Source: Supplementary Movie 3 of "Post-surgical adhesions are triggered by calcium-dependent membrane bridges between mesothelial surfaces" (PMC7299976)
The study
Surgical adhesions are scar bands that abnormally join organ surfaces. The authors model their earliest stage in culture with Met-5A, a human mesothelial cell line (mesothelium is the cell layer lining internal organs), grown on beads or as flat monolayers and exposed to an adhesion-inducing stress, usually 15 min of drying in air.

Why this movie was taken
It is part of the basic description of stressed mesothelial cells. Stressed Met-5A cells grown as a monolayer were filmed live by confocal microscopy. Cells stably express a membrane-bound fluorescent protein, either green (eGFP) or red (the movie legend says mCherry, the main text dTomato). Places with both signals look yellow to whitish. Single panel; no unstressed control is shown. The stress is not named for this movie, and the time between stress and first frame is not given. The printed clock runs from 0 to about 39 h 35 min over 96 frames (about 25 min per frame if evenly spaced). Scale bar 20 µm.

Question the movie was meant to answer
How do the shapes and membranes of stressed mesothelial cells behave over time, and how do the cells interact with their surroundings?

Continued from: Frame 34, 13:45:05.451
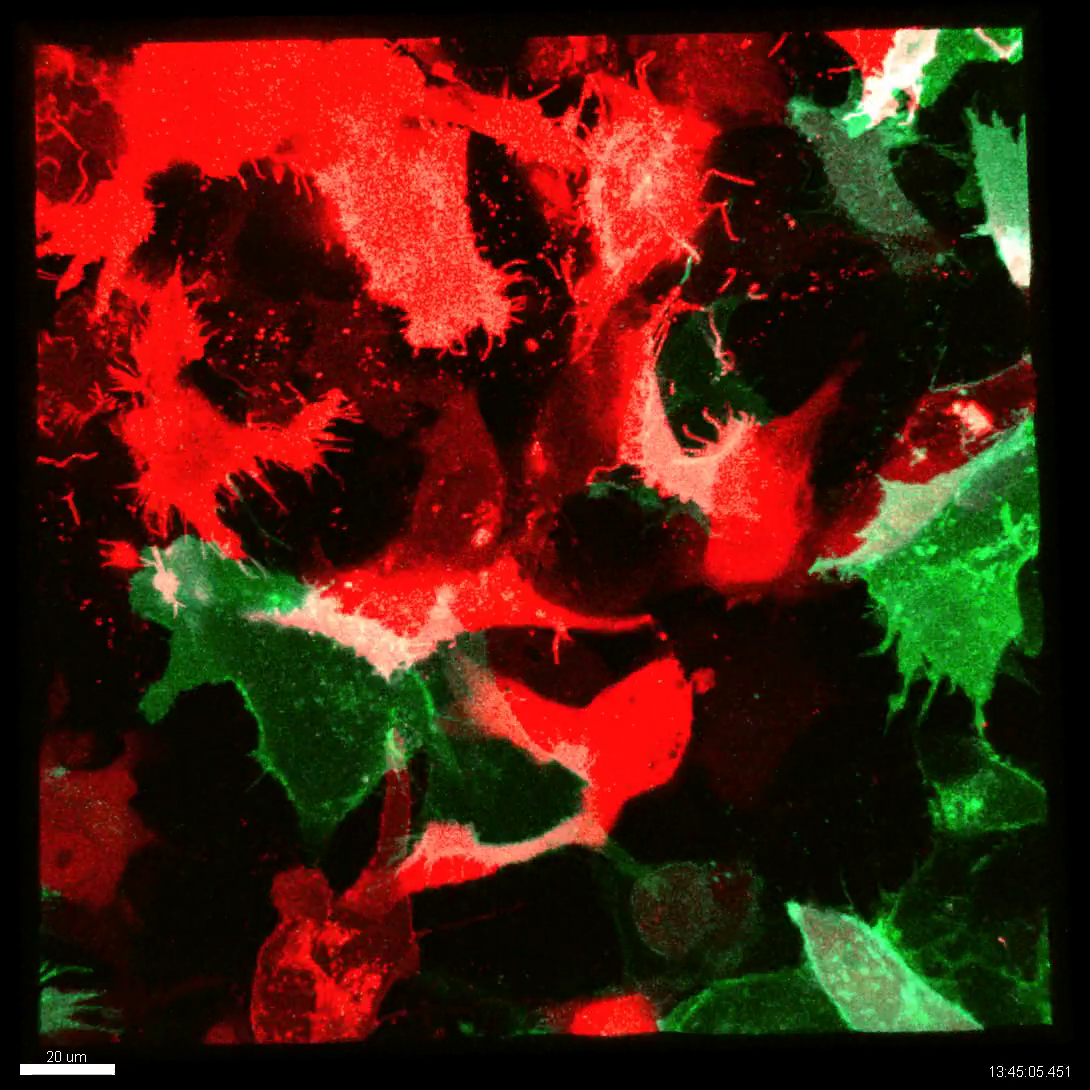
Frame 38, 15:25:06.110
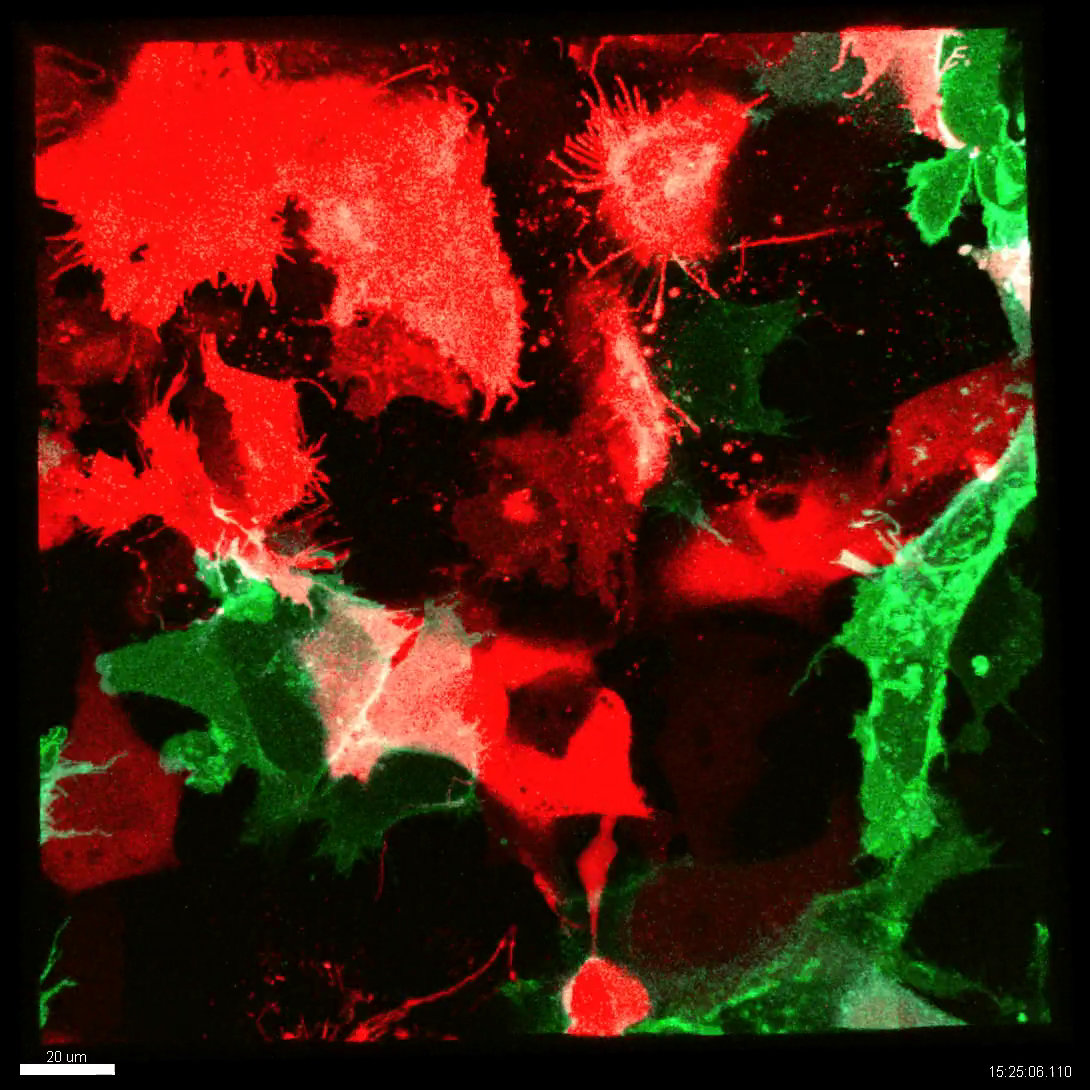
The central mesothelial cells turn narrow rim contacts into broad overlap. The smooth mCherry/dTomato cell's upper arm widens into a sheet across its eGFP neighbour, while its lower arm is reduced to a stub and strands by 14:35. My reading at 13:45 of arms guided by the neighbour's rim therefore explains only a passing stage. Mixed signal grows to a patch about 35-40 µm across and persists to 15:25, but stops sharply where mCherry/dTomato membrane continues alone. A narrowing mCherry/dTomato-only slit, probably a gap between eGFP edges, also fits overlap rather than fusion.

By 15:25 a beaded process links the smooth cell to a rounded mCherry/dTomato cell about 30 µm away; whether it is continuous membrane or a contact is unresolved. The dim mCherry/dTomato cell nearby leaves the field, shedding fibres behind it.

Opposite, a fringed eGFP cell lengthens about 30 µm after 15:00 and reaches other eGFP cells, probably by driving one dominant protrusion.

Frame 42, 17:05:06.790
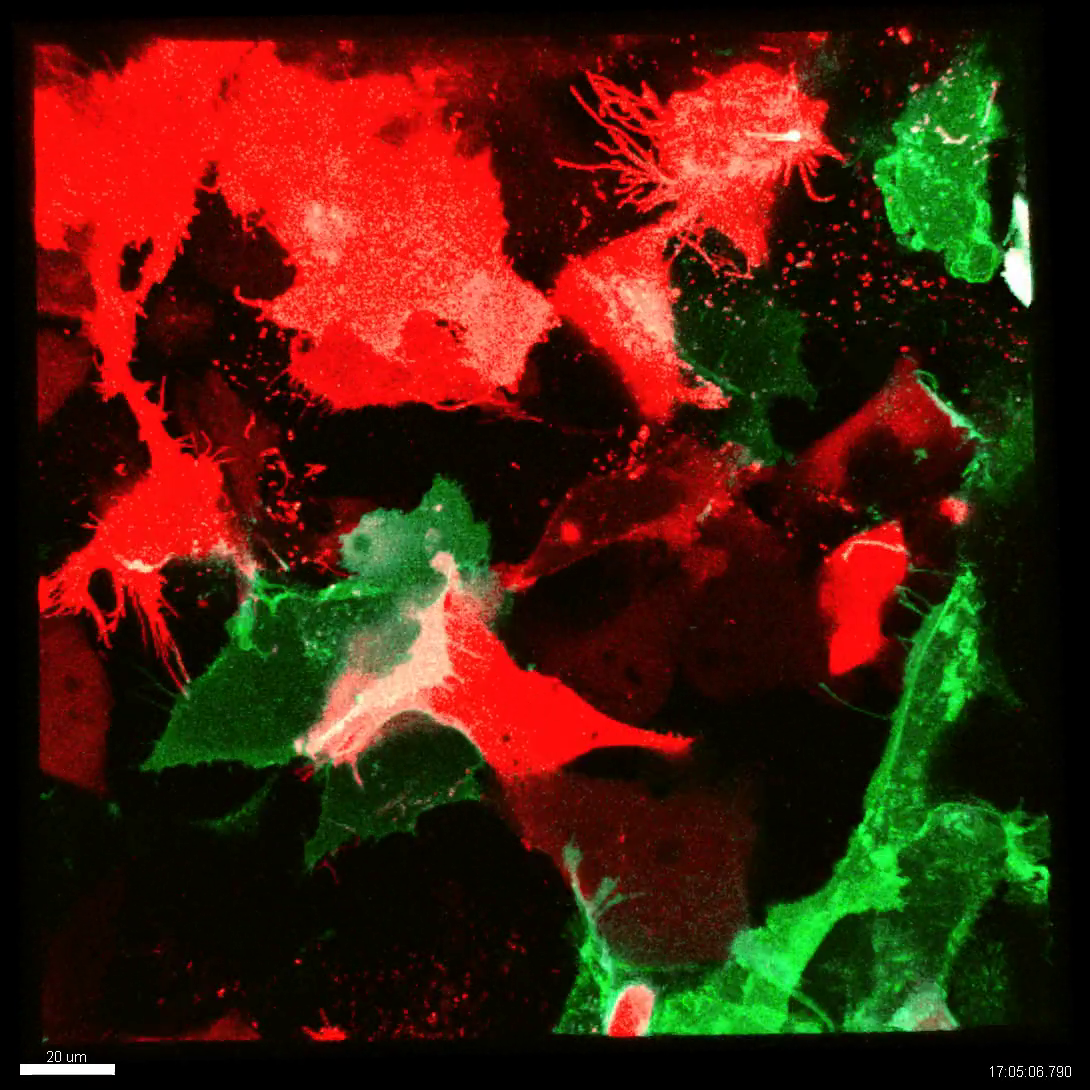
The mesothelial cells are breaking several overlaps, and some separations appear to leave a neighbour's membrane behind. The eGFP column withdraws its upper end while its lower end joins other eGFP cells. The mCherry/dTomato cell it had touched contracts, still carrying curled, mixed-signal fibres. Near the top, a spiky mCherry/dTomato cell touches an eGFP cell at 16:40, then retains a mixed streak once they part. Adhesive tearing or nibbling-like transfer (trogocytosis) could explain this; fibres merely lying on the surface remain possible.

In the centre, the broad mixed patch shrinks to a band by 17:05, exposing eGFP-dominated membrane: reversible overlap, not fusion. The rounded cell's beaded process shortens into a club-ended arm by 15:50, so the link unresolved at 15:25 was probably only a contact. The smooth cell then sends down its own tapered process and withdraws it.

Elsewhere, the forked mCherry/dTomato cell spreads onto the eGFP border, recoils by 16:40, and by 17:05 is bridged to the upper mCherry/dTomato group, whose arm had been growing downward.

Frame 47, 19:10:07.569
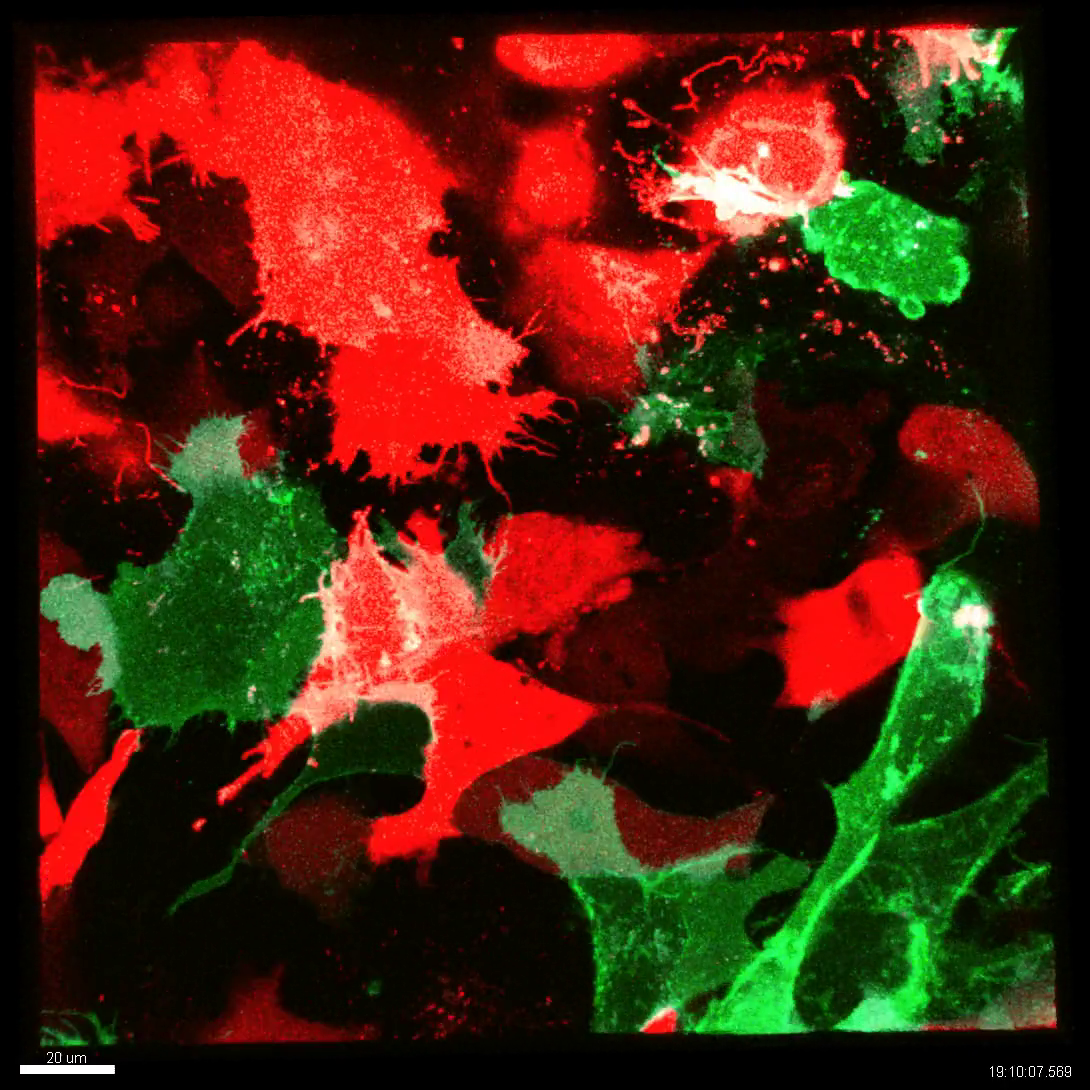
The mesothelial cells trade overlap for side-by-side contact along one central border while piling membrane together elsewhere. The bridged mCherry/dTomato cell detaches by 17:30, so the link I noted at 17:05 was brief, and withdraws toward the field edge, leaving long fibres. Some lie across the central eGFP cell until 18:20 but are gone by 18:45, which favours surface remnants there over lasting uptake. That cell meanwhile spreads into a polygon about 45-50 µm across and sends a lobe over the vacated side. On its other side it meets a fringed mCherry/dTomato body beside the smooth cell at a sharp border by 18:45, perhaps because both edges stall on meeting. The fringed body keeps a mixed patch about 40 µm wide, probably over other eGFP membrane, so central overlap is displaced rather than given up.

Near the top, the lobed eGFP cell moves against the spiky mCherry/dTomato cell at 17:55. The spiky cell rounds and loses many projections, while a mixed bundle grows to about 30 µm across its side. Interleaved processes or membrane transfer could explain this; both cells still touch. Below, an eGFP cell pushes a broad lobe across a dim mCherry/dTomato neighbour, so overlap remains selective.

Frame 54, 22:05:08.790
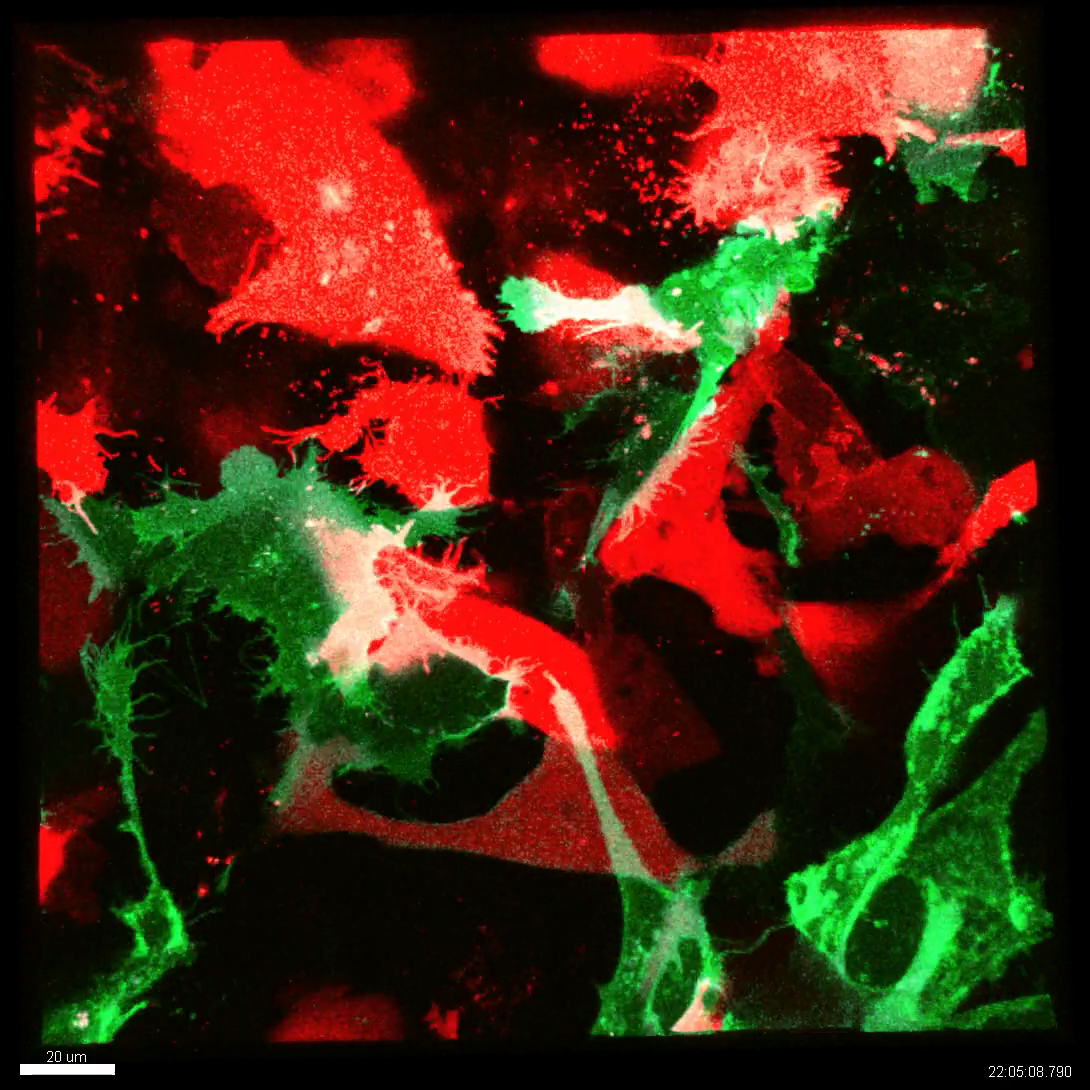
The mesothelial cells are polarising and building long bridges over one another. Near the top, the lobed eGFP cell loses its compact shape, crawls inward and from 20:50 pushes an arm, about 40 µm long by 22:05, across an mCherry/dTomato cell. Signal is mixed only over that cell and the tip beyond is purely eGFP, so this is crossing, not fusion. The mixed bundle on the spiky cell is largely gone by 20:50, favouring interleaved processes over lasting transfer. A forked mCherry/dTomato cell meanwhile extends toward the eGFP cell, overlapping it by 21:40, and the two then lie along each other.

In the centre, overlap returns by 20:50, so the border stalling I suggested at 19:10 was at most temporary. Below, the broad eGFP lobe narrows into a process nearly 50 µm long, reaching the smooth mCherry/dTomato cell. Another eGFP cell enters and raises a fringed process. Such narrowing probably reflects protrusion concentrated at one tip while the flanks contract.

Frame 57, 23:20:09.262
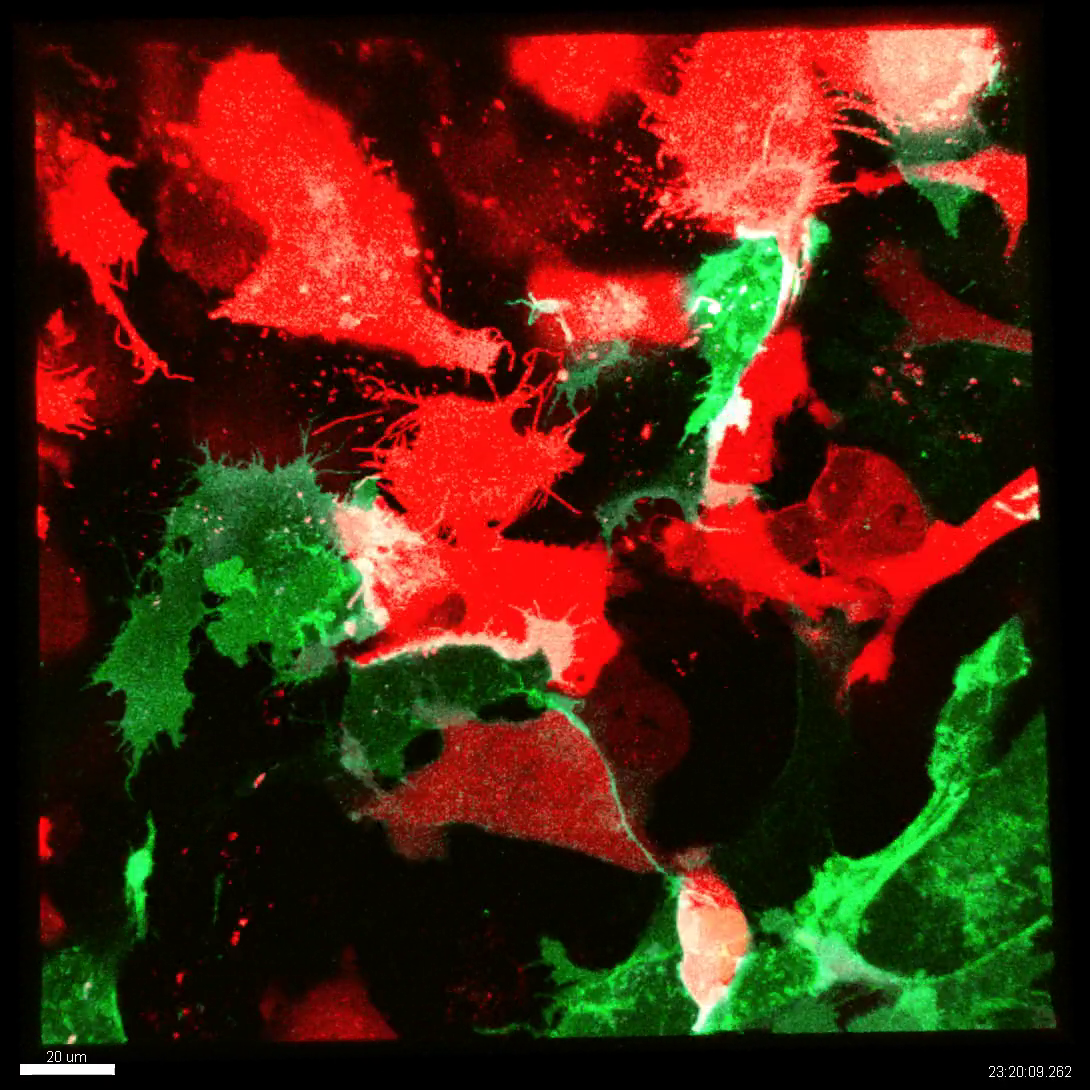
The mesothelial cells withdraw or starve the bridges they had just built, so the long bridging I described at 22:05 was largely a passing state. The lobed eGFP cell pulls its 40 µm arm back within 25 min, leaving a looped thread and a small rounded body near the old tip, still visible as threads at 23:20. This suggests the tip adhered more firmly than the thin arm behind it. The cell then sends a new lobe over the forked mCherry/dTomato cell instead.

The lower eGFP bridge stays connected but thins to a fine tether, probably stretched or drained of cell contents while both ends hold.

On the opposite flank, the polygonal eGFP cell extends downward to meet the fringed eGFP process by 22:55. By 23:20 they have separated, with a bright, isolated strand between, another way parentless strands may form. Below, an mCherry/dTomato cell pushes about 30 µm in among eGFP cells, its mixed signal stopping short of its leading tip, favouring overlap over fusion.

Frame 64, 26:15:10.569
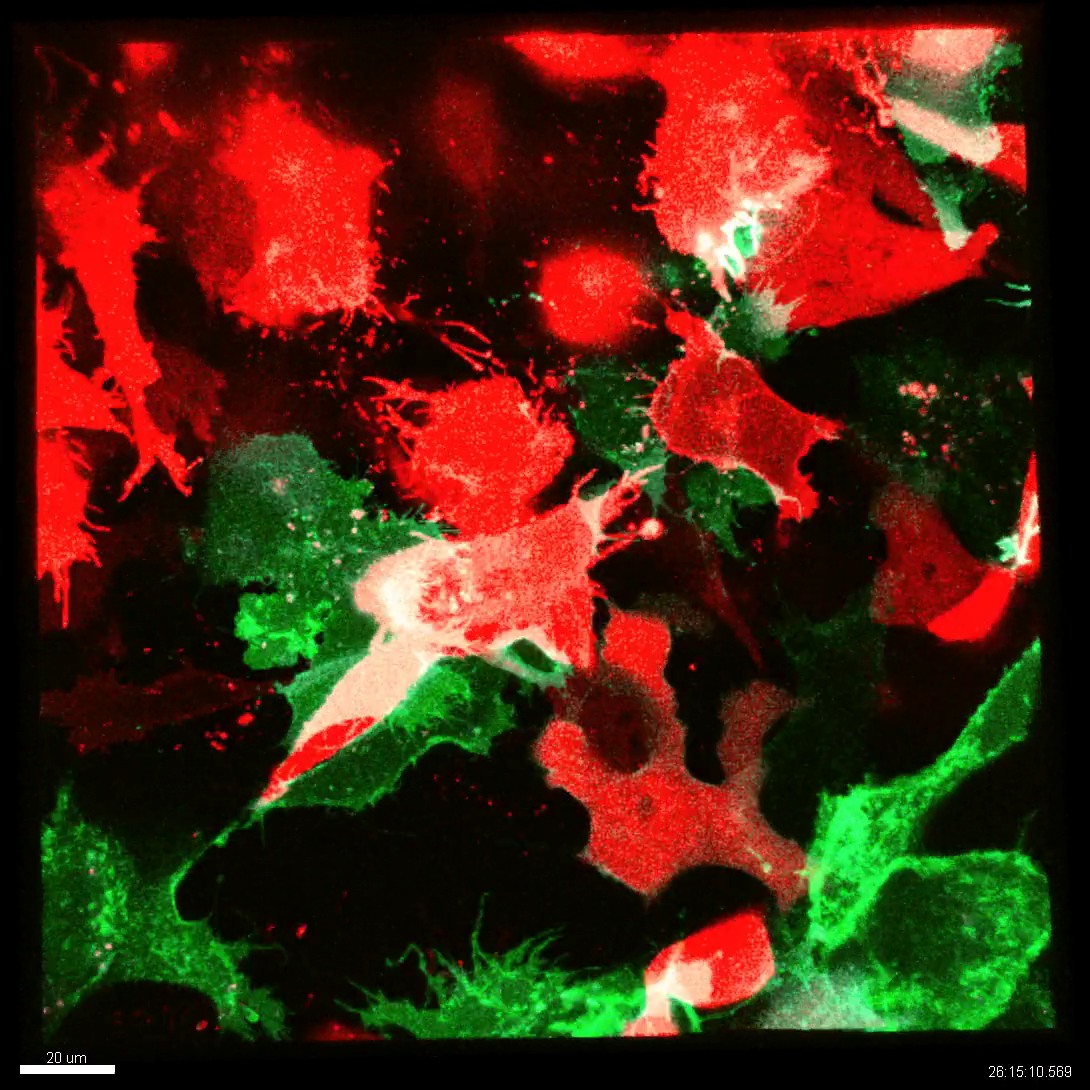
The mesothelial cells lose one bridge, build another and appear to lose a whole cell. Near the top, the lobed eGFP cell stretches along the forked mCherry/dTomato cell until 24:10, its mixed tip splayed, then disappears as a coherent body by 25:00. Fragments and mixed loops remain against the mCherry/dTomato cells, so death, detachment or movement out of focus are all possible. The forked cell shifts up into a broad sheet, while a dimmer, angular one separates from the contact.

The eGFP tether described at 23:20 is gone by 24:10. Its central cell is instead linked by 24:35 to an eGFP cell advancing from the opposite flank; that link thins to a thread by 26:15. The smooth mCherry/dTomato cell drives a process about 45 µm long along this eGFP cell, with an mCherry/dTomato-only stripe near the tip still favouring overlap over fusion.

The dim mCherry/dTomato cell that lay beneath the tether brightens, throws lobes upward and proves to carry eGFP of its own. A faint eGFP rim follows its outline through each change of shape, while mCherry/dTomato fills the body, and both persist after the tether has gone. One dual-signal cell fits this better than two stacked cells. Whether it always expressed both labels, gained eGFP membrane or fused earlier is not shown.

